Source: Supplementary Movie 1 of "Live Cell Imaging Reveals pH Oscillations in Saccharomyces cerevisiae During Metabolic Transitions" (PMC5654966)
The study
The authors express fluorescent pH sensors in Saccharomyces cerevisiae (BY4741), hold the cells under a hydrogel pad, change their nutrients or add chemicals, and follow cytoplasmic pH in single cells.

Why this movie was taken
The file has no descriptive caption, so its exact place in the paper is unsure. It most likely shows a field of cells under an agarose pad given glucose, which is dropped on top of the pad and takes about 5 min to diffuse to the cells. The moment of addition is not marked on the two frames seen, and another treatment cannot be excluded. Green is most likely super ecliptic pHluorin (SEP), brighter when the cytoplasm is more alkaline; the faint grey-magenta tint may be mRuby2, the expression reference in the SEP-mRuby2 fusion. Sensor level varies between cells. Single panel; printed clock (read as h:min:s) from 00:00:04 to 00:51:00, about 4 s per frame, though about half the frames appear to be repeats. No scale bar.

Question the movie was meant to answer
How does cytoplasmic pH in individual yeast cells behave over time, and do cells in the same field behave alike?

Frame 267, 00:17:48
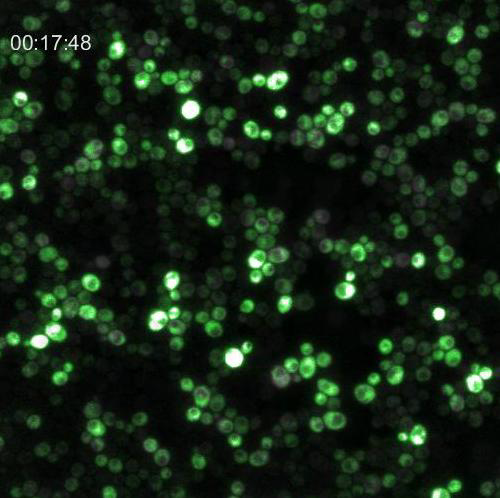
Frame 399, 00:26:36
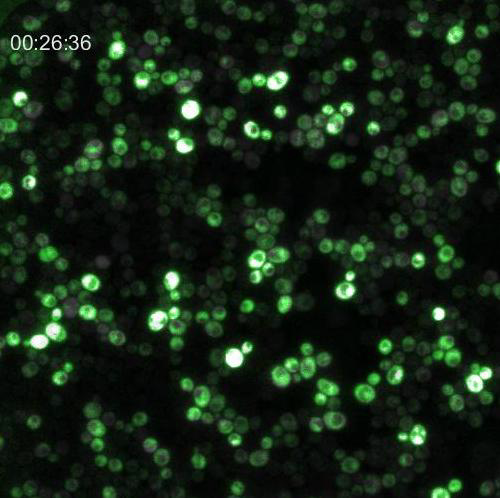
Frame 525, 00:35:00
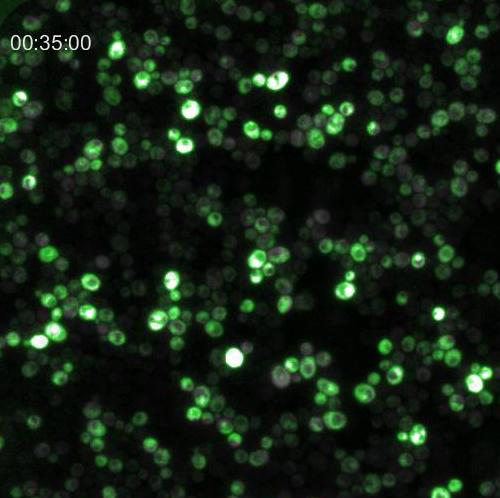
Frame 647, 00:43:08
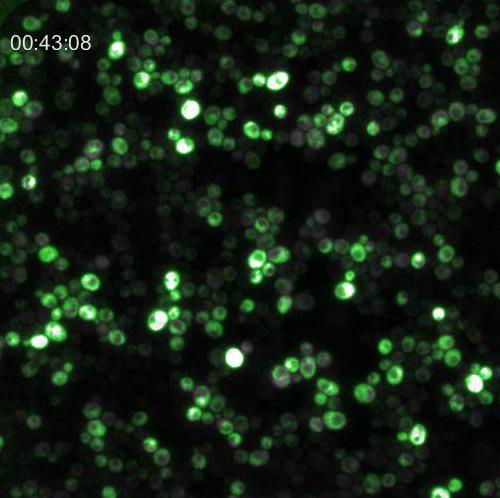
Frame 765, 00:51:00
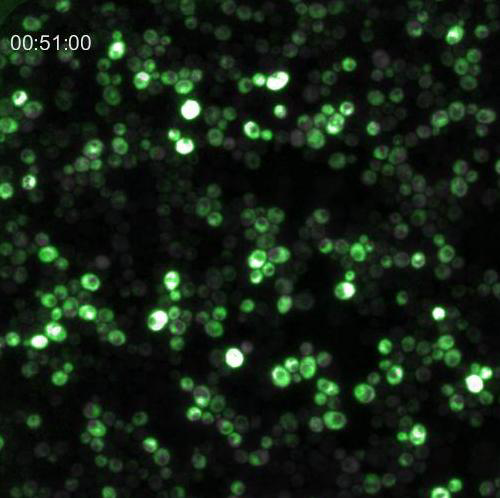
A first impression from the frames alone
Oscillation switches off and on again in the same cell after long steady intervals. Seen in the notes' traces: the oval cycles from about 6 to 14 min, stays steady at high SEP, and resumes near 28 min. A smaller neighbour is steady from about 11 min and resumes near 42 min. Restarting without a visible stimulus is not explained by a decaying response to glucose. Inference: each cell crosses into and out of an oscillating range as uptake, ATP demand or cell-cycle state changes.

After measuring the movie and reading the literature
Yeast acidity rhythms stop, then restart unprompted
After one feeding with sugar, about 11 to 13 of 403 yeast cells in this movie cycled their internal acidity, held steady for 12 to 34 minutes, then cycled again; the paper already reports and plots this, apparently including the cell singled out here.

The cause of the restarts cannot be tested here: there is no cell-cycle marker, no controlled glucose step, no calibrated pH and no second movie. What can be tested is whether the restarts are real, and they are.

Starved yeast given glucose can cycle its metabolism with a period near 40 seconds, and a cytoplasmic pH sensor shows this as green flicker. Both cells named by the first reader stop and restart. The oval cell cycles from about 6 to 14 min, is steady, and resumes near 27-28 min; its smaller neighbour stops near 10 min and resumes near 41-42 min. The silence is not a display effect: the neighbour is never clipped, and the oval stays flat after clipping ends. Adjacent cells stay steady while it cycles.

Across the field, 13 of 403 usable cells do this, 11 of them cleanly by eye. Noise surrogates through the same detector gave 7 false cases in 1209, so about 2 of 13 could be false; injected rhythms were recovered in 206 of 215 quiet cells at 15% amplitude but only 87 at 6%, so weak restarts are missed. Restarts spread from 26 to 47 min, which argues against one hidden addition. A small field-wide green loss near 26-30 min does overlap 7 of 13 restarts, including the oval's; that is no more clustering than chance (p 0.18), but the test is weak.

The first reader's idea, that cells drift out of and into an oscillating range, is partly supported. Amplitude mostly returns over several cycles. Sensor brightness fell before restart by more than in matched non-restarting cells in 11 of 13. Two cells go against this, restarting at or above their earlier active level, and many cells dim without restarting. So falling brightness is neither necessary nor sufficient, and noise-driven switching remains possible. Uptake, energy demand and cell cycle are untested.

The paper already has the result. It states that oscillations terminate and re-initiate, and lists restarting without extra glucose as a distinctive finding. Fig. S4 plots seven such cells over the same 51 minutes; its fifth trace matches the oval cell in burst, bump, restart and late rise. Fig. S5 seems to show the same group on a time axis half as long, so one axis may be off by two; my times follow the printed clock. Figs 2B, 4A and S6A show the population counterpart, a dip and recovery after one feeding.

Outside the source, the nearest paper opened, PMC3439430, shows single-cell spans that vary but no restart in the passages read. What is left as new is a post hoc link in 11 of 13 cells, too thin to score highly.

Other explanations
1. Hidden continuous cycling (saturation or compression): compression half-updates single cells, but the neighbour is unclipped and flat for about 30 min. About 3%.
2. Shared trigger: 215 cells not scored as oscillators lost about 8.5% of green between 22-25 and 30-33 min with red down 1.3%, and dark background fell too, so a small field-wide change is real and unexplained. It overlaps 7 of 13 restarts, including the oval's; uniform times would cluster as much with p 0.18, a weak test at n=13. The other 6 restart at 36-47 min. As the general cause about 5%; as a nudge to some cells about 15%.
3. Noise-driven hopping between coexisting steady and cycling states: predicts abrupt returns and no prior drift; cells 22, 109 and 125 would fit. About 30%, not excluded.
4. Light from an oscillating neighbour: adjacent cell 251 stays flat beside cycling cells 6 and 63. Below 2%.
5. Detector false positives: about 2 expected against 13 seen; rejected for the set, not for every cell.
6. Light exposure: the paper reports UV/blue suppression, which predicts stopping rather than restarting; not varied here.

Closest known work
PMC5654966 (source; opened): same phenomenon and sensor, apparently the same cell. Left over: the count per field, the gradual return and the SEP fall before restart (11 of 13 against controls), all post hoc.
PMC3439430 (opened, passages): nearest outside paper. NADH oscillations in single immobilised S. carlsbergensis; oscillating time spans 'vary considerably from cell to cell' and the response is always transient in batch. Differs: NADH, other strain, no stop and restart in the passages read.
PMC7661732 (opened, term search): partial synchrony in single-cell NADH; no restart passage found.
PMC4371117 (opened, term search): entrainment of single cells by imposed perturbation; external drive.
PMC5701229 (abstract only): glycolytic oscillations coupled to intracellular water.

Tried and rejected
Rejected as causes of the silence: saturation and block compression, drift, neighbour light. A common trigger is not supported (p 0.18) but not excluded for the 7 restarts near the green decline. Detector: thresholds gave 8, 13 and 15 cells; surrogates 7 of 1209 false on-off-on and 66 of 1209 false single bursts; injection recovery 87 to 212 of 215. It marks the oval's first burst only from 10.6 min although it cycles from about 6, so start times are approximate. Narrowed: my first claim that SEP fall distinguishes all 13 restarting cells; against matched controls it holds in 11. Cannot be run here: cell-cycle marker, controlled glucose steps, calibrated pH, replicate movies. Searches 13, 14, 19 and 20 found no other stop-restart report.

